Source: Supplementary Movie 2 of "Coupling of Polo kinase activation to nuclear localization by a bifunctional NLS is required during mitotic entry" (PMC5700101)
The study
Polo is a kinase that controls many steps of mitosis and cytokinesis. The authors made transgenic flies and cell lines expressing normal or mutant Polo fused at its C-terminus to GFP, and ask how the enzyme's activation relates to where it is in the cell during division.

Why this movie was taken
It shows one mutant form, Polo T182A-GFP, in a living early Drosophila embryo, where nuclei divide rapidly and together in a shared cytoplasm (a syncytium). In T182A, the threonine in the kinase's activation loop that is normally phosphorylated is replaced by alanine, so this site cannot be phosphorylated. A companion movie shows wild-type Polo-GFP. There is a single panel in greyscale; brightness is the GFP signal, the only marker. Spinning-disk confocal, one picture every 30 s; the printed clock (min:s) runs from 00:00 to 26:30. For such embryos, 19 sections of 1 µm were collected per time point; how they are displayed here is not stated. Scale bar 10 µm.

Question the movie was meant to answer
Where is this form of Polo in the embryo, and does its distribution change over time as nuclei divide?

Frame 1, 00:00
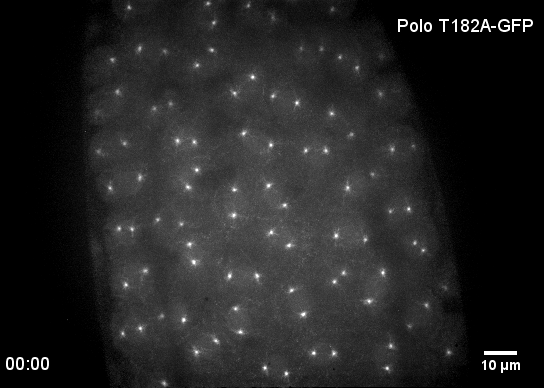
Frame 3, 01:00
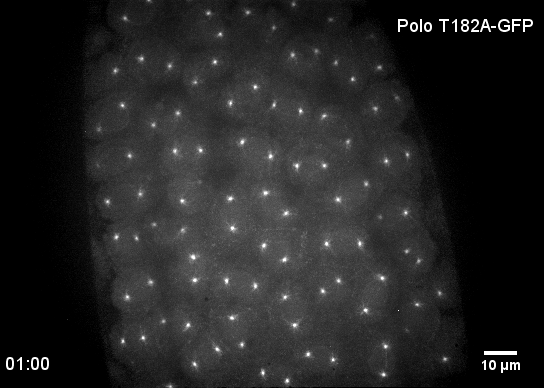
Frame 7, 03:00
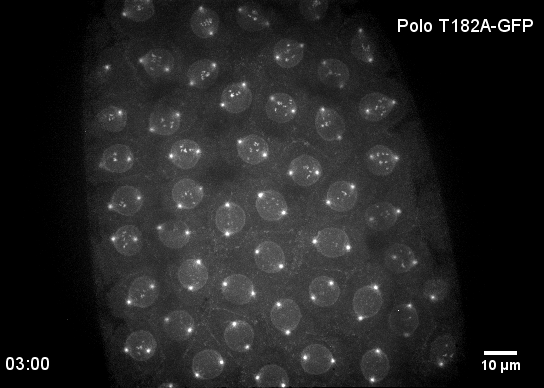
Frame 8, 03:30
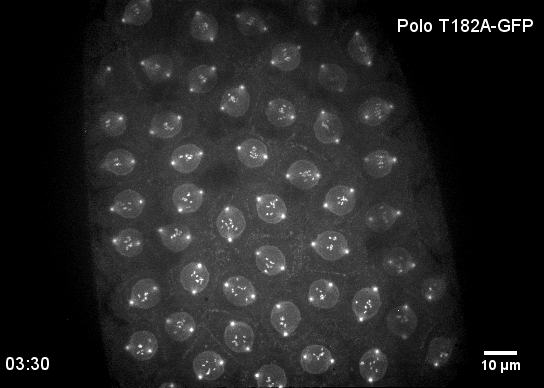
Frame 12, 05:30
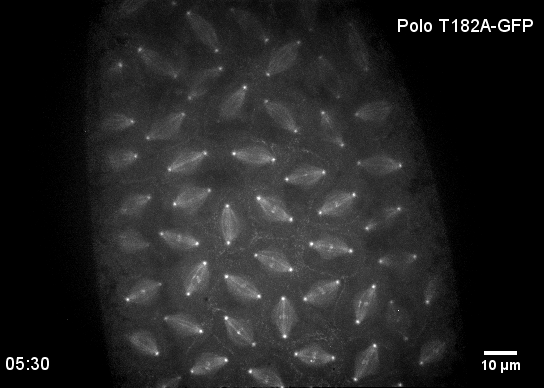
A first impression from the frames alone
Nuclear filling precedes kinetochore docking by about 30-60 s, in leading and lagging nuclei of both mitoses. Frames: discs with diffuse T182A but no or few dots at 03:00 hold many bright dots at 03:30. Lower nuclei repeat this at 16:30 and 17:00. Inference: being inside the nucleus is not enough. Docking sites seem to appear suddenly, or an inhibitor of docking is removed, after entry. The two-step order is visible because the mutant starts from a nearly empty nucleus; with wild type the high starting pool would partly hide it.

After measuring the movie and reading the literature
Polo fills fly nuclei before marking kinetochores
In one early fly embryo making a Polo kinase that cannot be activated, the kinase starts to enter each nucleus about half a minute before bright kinetochore dots appear, and in an embryo with normal Polo the nuclei hold as much of it minutes earlier without any dots, so being inside the nucleus is not enough to dock.

What cannot be tested comes first. These embryo movies have one colour and 30-s steps, so neither barrier loss, Cdk1 activity nor docking-site priming can be timed. The order of events can.

In the T182A embryo the order is real. Nuclear signal rose between 60 and 30 s before dots in 12 of 12 nuclei of the first mitosis and 42 of 43 of the second, while dots stayed at baseline. Dots then rose at least four-fold in one frame in 45 of 55. They were fainter beforehand than linear growth with entry predicts in 38 of 41 second-mitosis nuclei. Onset sweeps down the embryo in both mitoses. The lag is one frame, sometimes two, from the first tenth of the rise, but mostly zero from a quarter or a half. About 30 s is fair; 30-60 s is too generous.

That being inside the nucleus is not enough is better seen in wild type. Every nucleus of one mitosis (31 of 31) and 17 of 19 of the other had, at least a minute before dots, a dot-free frame with as high a nucleus/cytoplasm ratio as at dot onset. This must be narrowed: at -60 s it holds in only 3 of 50 nuclei, because the ratio dips and then rises again in the last 30 s (47 of 50). Concentration alone is excluded as the rule; a last-minute step in concentration at the right stage is not. The reader's remark that wild type would hide the effect is wrong for dot-free nuclear Polo, and the mutant nucleus is not nearly empty (ratio 1.07-1.2; paper about 1.1).

I infer that kinetochores become competent late in entry. The paper's statement that docking needs phosphorylated targets and the late loading of Ndc80 subunits in the same embryos (PMC3352094) fit this. Whether sites appear or an inhibitor leaves is untested.

D-Mel cells argue against a general rule. Wild-type dots appear there about 12 min before envelope breakdown, T182A dots at about breakdown (Suppl. Fig. 4b), and the wild-type cell shows dots in a dark nucleoplasm. Docking there follows supply or T182. My claim covers one embryo per genotype.

Fig. 1a already displays filled, dot-free wild-type prophase nuclei without timing them. This is a modest, quantified case of known priming-dependent docking.

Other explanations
1. Concentration-dependent docking with a steep or thresholded law (about 20%). For: in T182A dots always come at the highest N/C so far (0 of 55 exceptions at -60 s or earlier), and WT N/C also rises in the last 30 s (47 of 50). Against: linear growth is rejected in 38 of 41 T182A nuclei, and WT had equal or higher N/C without dots earlier in 48 of 50. Those WT frames are at an earlier cell-cycle stage, so this excludes concentration alone but not concentration plus stage.

2. Both start together within one 30-s interval (about 30% for a true lag well under 20 s; overlaps with the best explanation). For: zero lag in most nuclei at 25-50% definitions. Against: at least one frame of dot-free 10% rise in 37 of 42.

3. Focus or projection artefact (about 5%). For: display not stated, out-of-focus light biases N/C, nuclei swell. Against: 19 x 1 um stack; rim and centrosomes are sharp in dot-free nuclei; wave-like onset; both genotypes.

4. T182 phosphorylation or Polo supply as the switch. In embryos T182A does dock, so T182 phosphorylation is not essential. Its timing relative to WT is untested there. In D-Mel cells T182A docking is delayed to about NEB, which supports this rival in cells.

5. Removed inhibitor versus newly made sites: cannot tell.

6. The reader's 'WT would partly hide it': not supported for dot-free nuclear Polo, which WT shows for minutes; true only for the diffuse-rise step, which WT cannot show.

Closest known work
Nearest opened: PMC3352094 (read by passages). Live syncytial embryos, cycle 12: Spc105 is imported in prophase and binds at once; Ndc80 complex subunits load only after NEB and lag behind. Same: same system, staged loading of kinetochore proteins around entry and NEB. Differs: not Polo; there is no lag between Spc105 import and binding. Left as new: the per-nucleus order for Polo (a diffuse rise about one 30-s frame before dots in T182A; WT nuclei loaded but dot-free).

PMC5700101 (source, opened by passages): same movies and stills; primed targets needed for docking. Differs: no per-nucleus timing in embryos.

PMC3265468 (opened by passages): fixed Drosophila cultured cells; Polo at centromeres from early prophase, before INCENP, and total Polo localizes normally without INCENP. Same: docking separable from T182 phosphorylation. Differs: fixed, no lag, and earlier docking than in these embryos.

PMC4918322 and PMC13161223 (search abstracts only, not opened): CDK1 priming for PLK1 docking in human cells.

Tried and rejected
My first draft said both genotypes dock at the same relative time and that T182 is unlikely to be the switch. Withdrawn: traces were aligned to dot onset itself, the WT upturn from -60 to -30 s is weak (24 of 31 and 13 of 19 nuclei; above 0.03 in only 14 of 31 and 6 of 19), and Suppl. Fig. 4b shows T182A delayed in cells. I also narrowed 'the same ratio two minutes earlier': it holds at -120 s in 17 of 31 nuclei, not all.

The first two trackers locked onto centrosomes and were replaced. Dot thresholds 9-20 keep the order; lag length depends on definition. A second centring of the first mitosis kept 7-9 nuclei, and its linear-growth test was not significant (p=0.055). WT lag was scorable in only 3-5 nuclei and gave mostly 0 or negative values. NLS7A dot metric rose from 7 to 12 over noise of 4-5 without visible dots; unused. Frames are not repeated or spliced; background stable; at most 174 saturated pixels in the central region.

